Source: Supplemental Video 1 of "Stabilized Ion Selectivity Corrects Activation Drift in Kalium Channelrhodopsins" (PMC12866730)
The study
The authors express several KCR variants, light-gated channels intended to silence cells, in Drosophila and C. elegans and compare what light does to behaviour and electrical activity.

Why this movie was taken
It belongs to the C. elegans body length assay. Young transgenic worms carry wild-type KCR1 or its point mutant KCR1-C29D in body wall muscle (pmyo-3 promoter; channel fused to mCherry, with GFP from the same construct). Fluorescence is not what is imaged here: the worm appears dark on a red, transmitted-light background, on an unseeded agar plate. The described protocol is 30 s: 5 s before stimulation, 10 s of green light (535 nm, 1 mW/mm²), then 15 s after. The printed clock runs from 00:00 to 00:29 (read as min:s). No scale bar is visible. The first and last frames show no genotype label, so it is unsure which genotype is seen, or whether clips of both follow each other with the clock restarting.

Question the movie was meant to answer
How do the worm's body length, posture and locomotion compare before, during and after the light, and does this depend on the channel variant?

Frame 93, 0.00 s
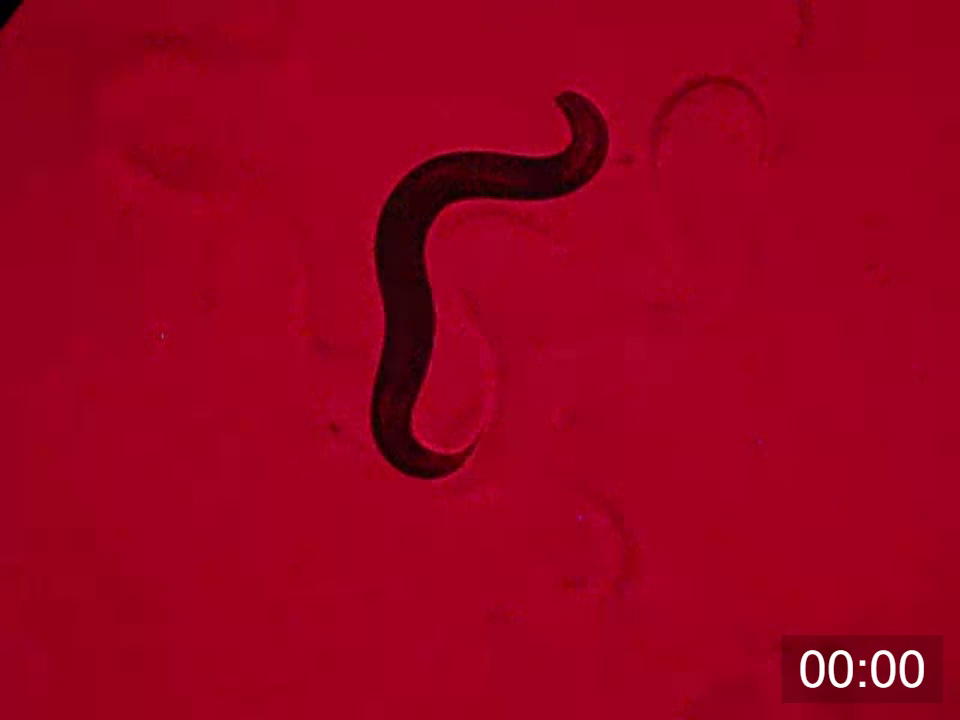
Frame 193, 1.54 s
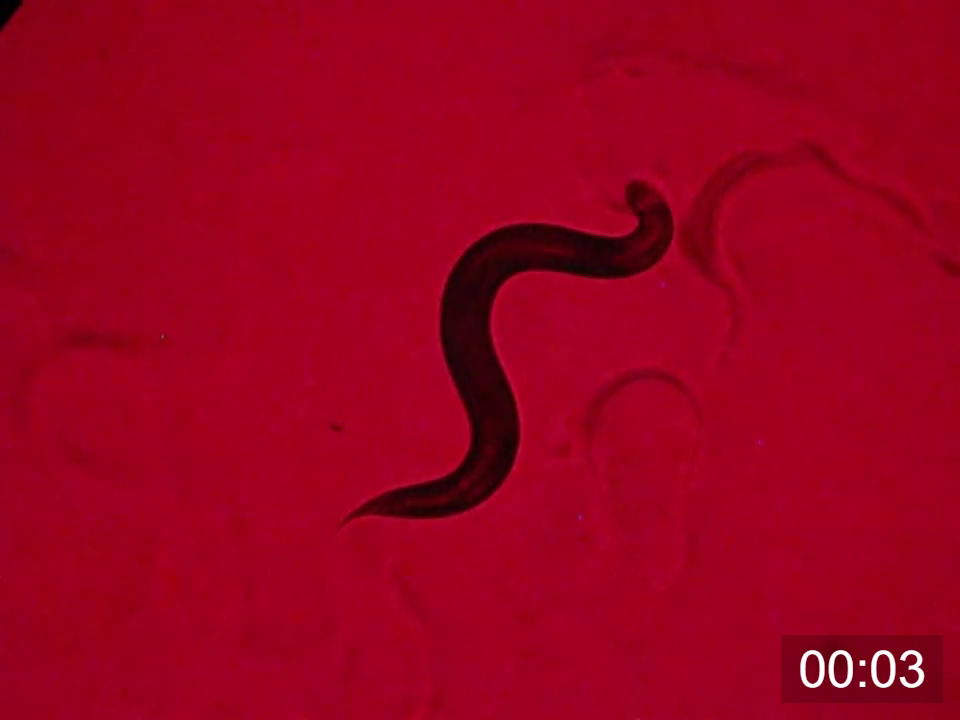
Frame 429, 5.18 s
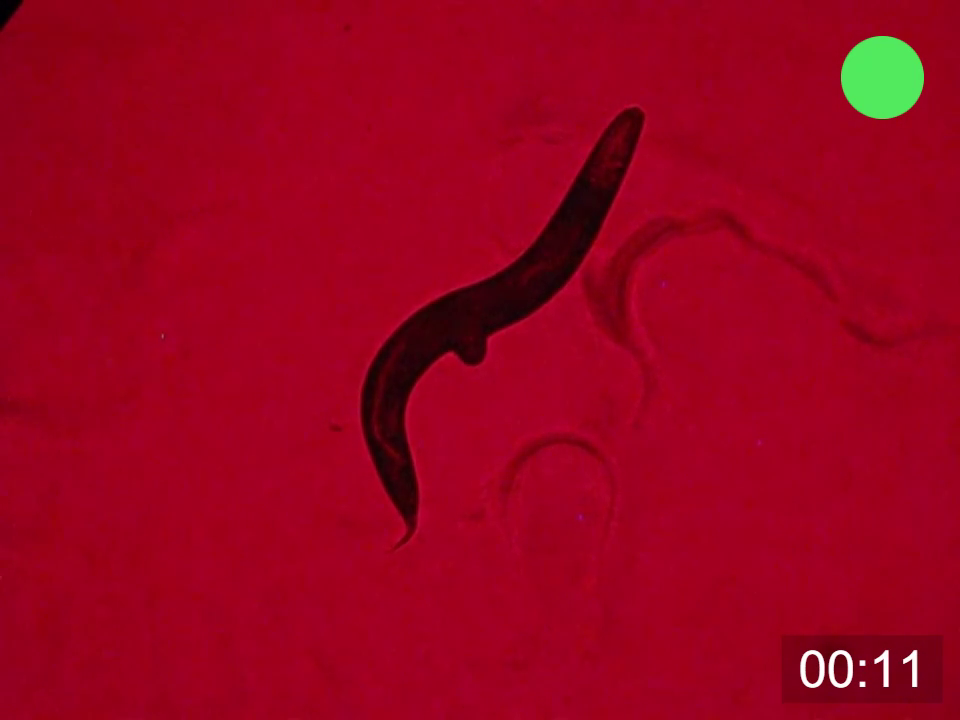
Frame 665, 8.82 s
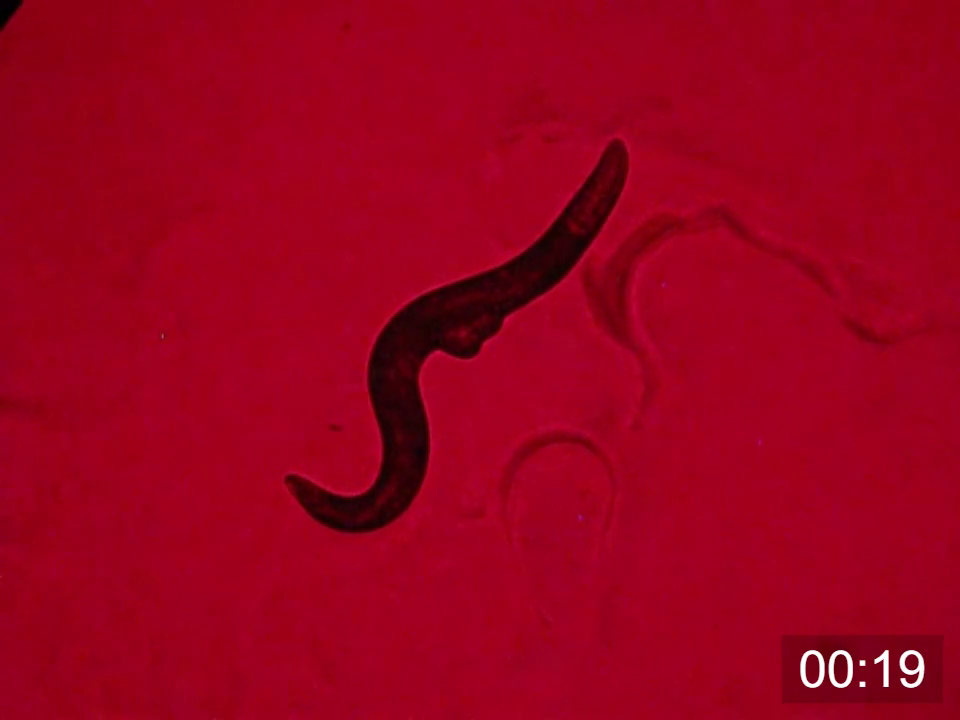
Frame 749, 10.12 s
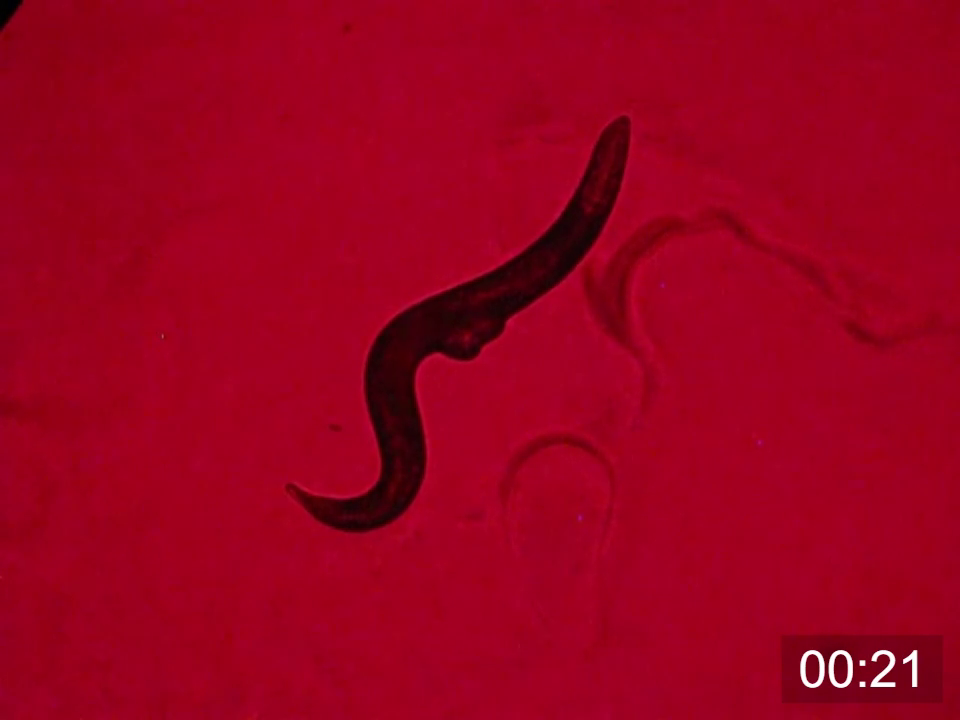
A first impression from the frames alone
Two-phase wild-type response: immediate arrest and slight lengthening, then slow ramped shortening. Seen: crawling stops within about 0.3 s of the light marker, when the body is not yet shorter and traces about 3% longer. The head bend then fades, and the body shortens gradually, reaching about a tenth below baseline near 00:11 and slightly more by the end of light. Arrest and shortening are therefore separated by seconds, so contraction did not cause the initial stop. Established: in other work KCR1's potassium preference falls during illumination. Inference: the muscle may first be shunted or held near the potassium equilibrium potential, then slowly depolarised by sodium entry or by potassium accumulating outside the cells. One pulse on one channel could thus silence and then excite the same muscle. The 3% lengthening is close to tracing error.

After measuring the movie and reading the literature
Light first relaxes, then contracts the worm
In the one filmed worm whose muscles carry the light-gated potassium channel KCR1, green light first stopped and slightly lengthened the body and then shortened it by about a tenth over ten seconds, a result the source paper already plots and discusses.

What cannot be tested here comes first. The movie holds one wild-type worm, one C29D worm and one pulse each, with no voltage, no other pulse length and no unfed-retinal animal. It shows what the body did, not why.

The observation holds in that one wild-type worm (title card). Midline length varied by under 1% before light. At onset it rose to 1.043, and 9 of 10 samples between 4.9 and 6.2 s exceeded 1.02, against none of 37 before. It then fell smoothly, crossing baseline 1.5 s after onset and reaching 0.878 just before light off. Crawling reached the still level about half a second after onset and stayed there in 71 of 74 samples, whereas none of 35 earlier samples was that still. The head bend faded during the fall.

Three points correct the first reader. The early lengthening is larger and clearer than stated. Stillness arrives a little later than 0.3 s. The decline begins as crawling stops, so arrest and the onset of decline are not seconds apart; only shortening below baseline is delayed. One sample before the marker the worm was already longer and slower, so onset timing is uncertain.

The C29D worm lengthened by 7% and stayed long, so the method detects lasting relaxation.

The best reading is inhibition followed by depolarisation. Two facts weaken parts of it: the paper marks the early wild-type elongation as not significant in both strains, and its recordings outside the worm show only modest loss of voltage for KCR1 2.0 over 2 s, with a significant reversal shift in C29D too. Loss of selectivity alone may therefore not suffice; run-down of the potassium gradient is the authors' other suggestion. This movie cannot choose.

The paper already reports the result. Its text says 'only a brief elongation followed by persistent contraction'. Figure 5E plots it for 31 animals beside nearly flat no-retinal controls, and Figure S6 repeats it in a second strain of 35. Figure 3 shows the related contrast in fly larval muscle. It credits its reference 28 with the earlier worm finding, which I could not open. The nearest other paper opened, PMC11043423, concerns neuronal silencing in worms.

What remains is a small corollary from one worm: stillness spans both phases, so it is a poor measure of silencing. I score the finding low.

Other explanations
1) Depolarisation from the start, with mechanical delay: does not predict the 4% lengthening (9 of 10 samples) or lasting C29D lengthening. Muscle voltage, which would decide, is not in the paper as read. About 5%.
2) Tracing or posture artefact: lengthening occurs while the head bend persists, and length falls as the body straightens, opposite to a straightening bias; the paper's averages agree. About 2%.
3) Light or heat response independent of the channel: no-retinal animals show neither phase; not filmed here. About 2%.
4) Other or mixed causes, such as a muscle response that outlasts or overcomes the channel's voltage effect: about 3%.
Within the two-phase account, selectivity drift versus gradient run-down is left open.

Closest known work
- PMC12866730 (source, text and figures opened): same strains, same light, same two phases, same candidate mechanisms. Differs only in not giving arrest latency in the passages read. Nothing substantive is left as new.
- PMC11043423 (opened by keyword), nearest other paper opened: KCR1-ET and KCR2-ET in all worm neurons suppress movement with rapid recovery; neurons, not muscle, and no contraction phase in the passages read.
- Source reference 28 (not found in PMC; not opened): the source describes it as showing transient relaxation under strong continuous light, and KCR1 hyperpolarising only briefly before depolarisation.
- PMC9315411 (WormRuler; search opening only): measuring method.

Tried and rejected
Tracing noise as cause of the early rise: rejected (9 of 10 samples above 1.02 against 0 of 37 before). Posture bias: rejected (bend persists during the rise). Spliced or frozen frames at onset: none seen in the frame differences. Ordinary pause in crawling: not seen in 35 pre-light samples, though that is under 5 s of one worm. Area and width as second measures: not used, since area rose before light and the egg contaminates both. Centroid speed: noisy, replaced by frame difference. Exact arrest latency: not resolvable better than about 0.13-0.3 s because of sampling and the marker.

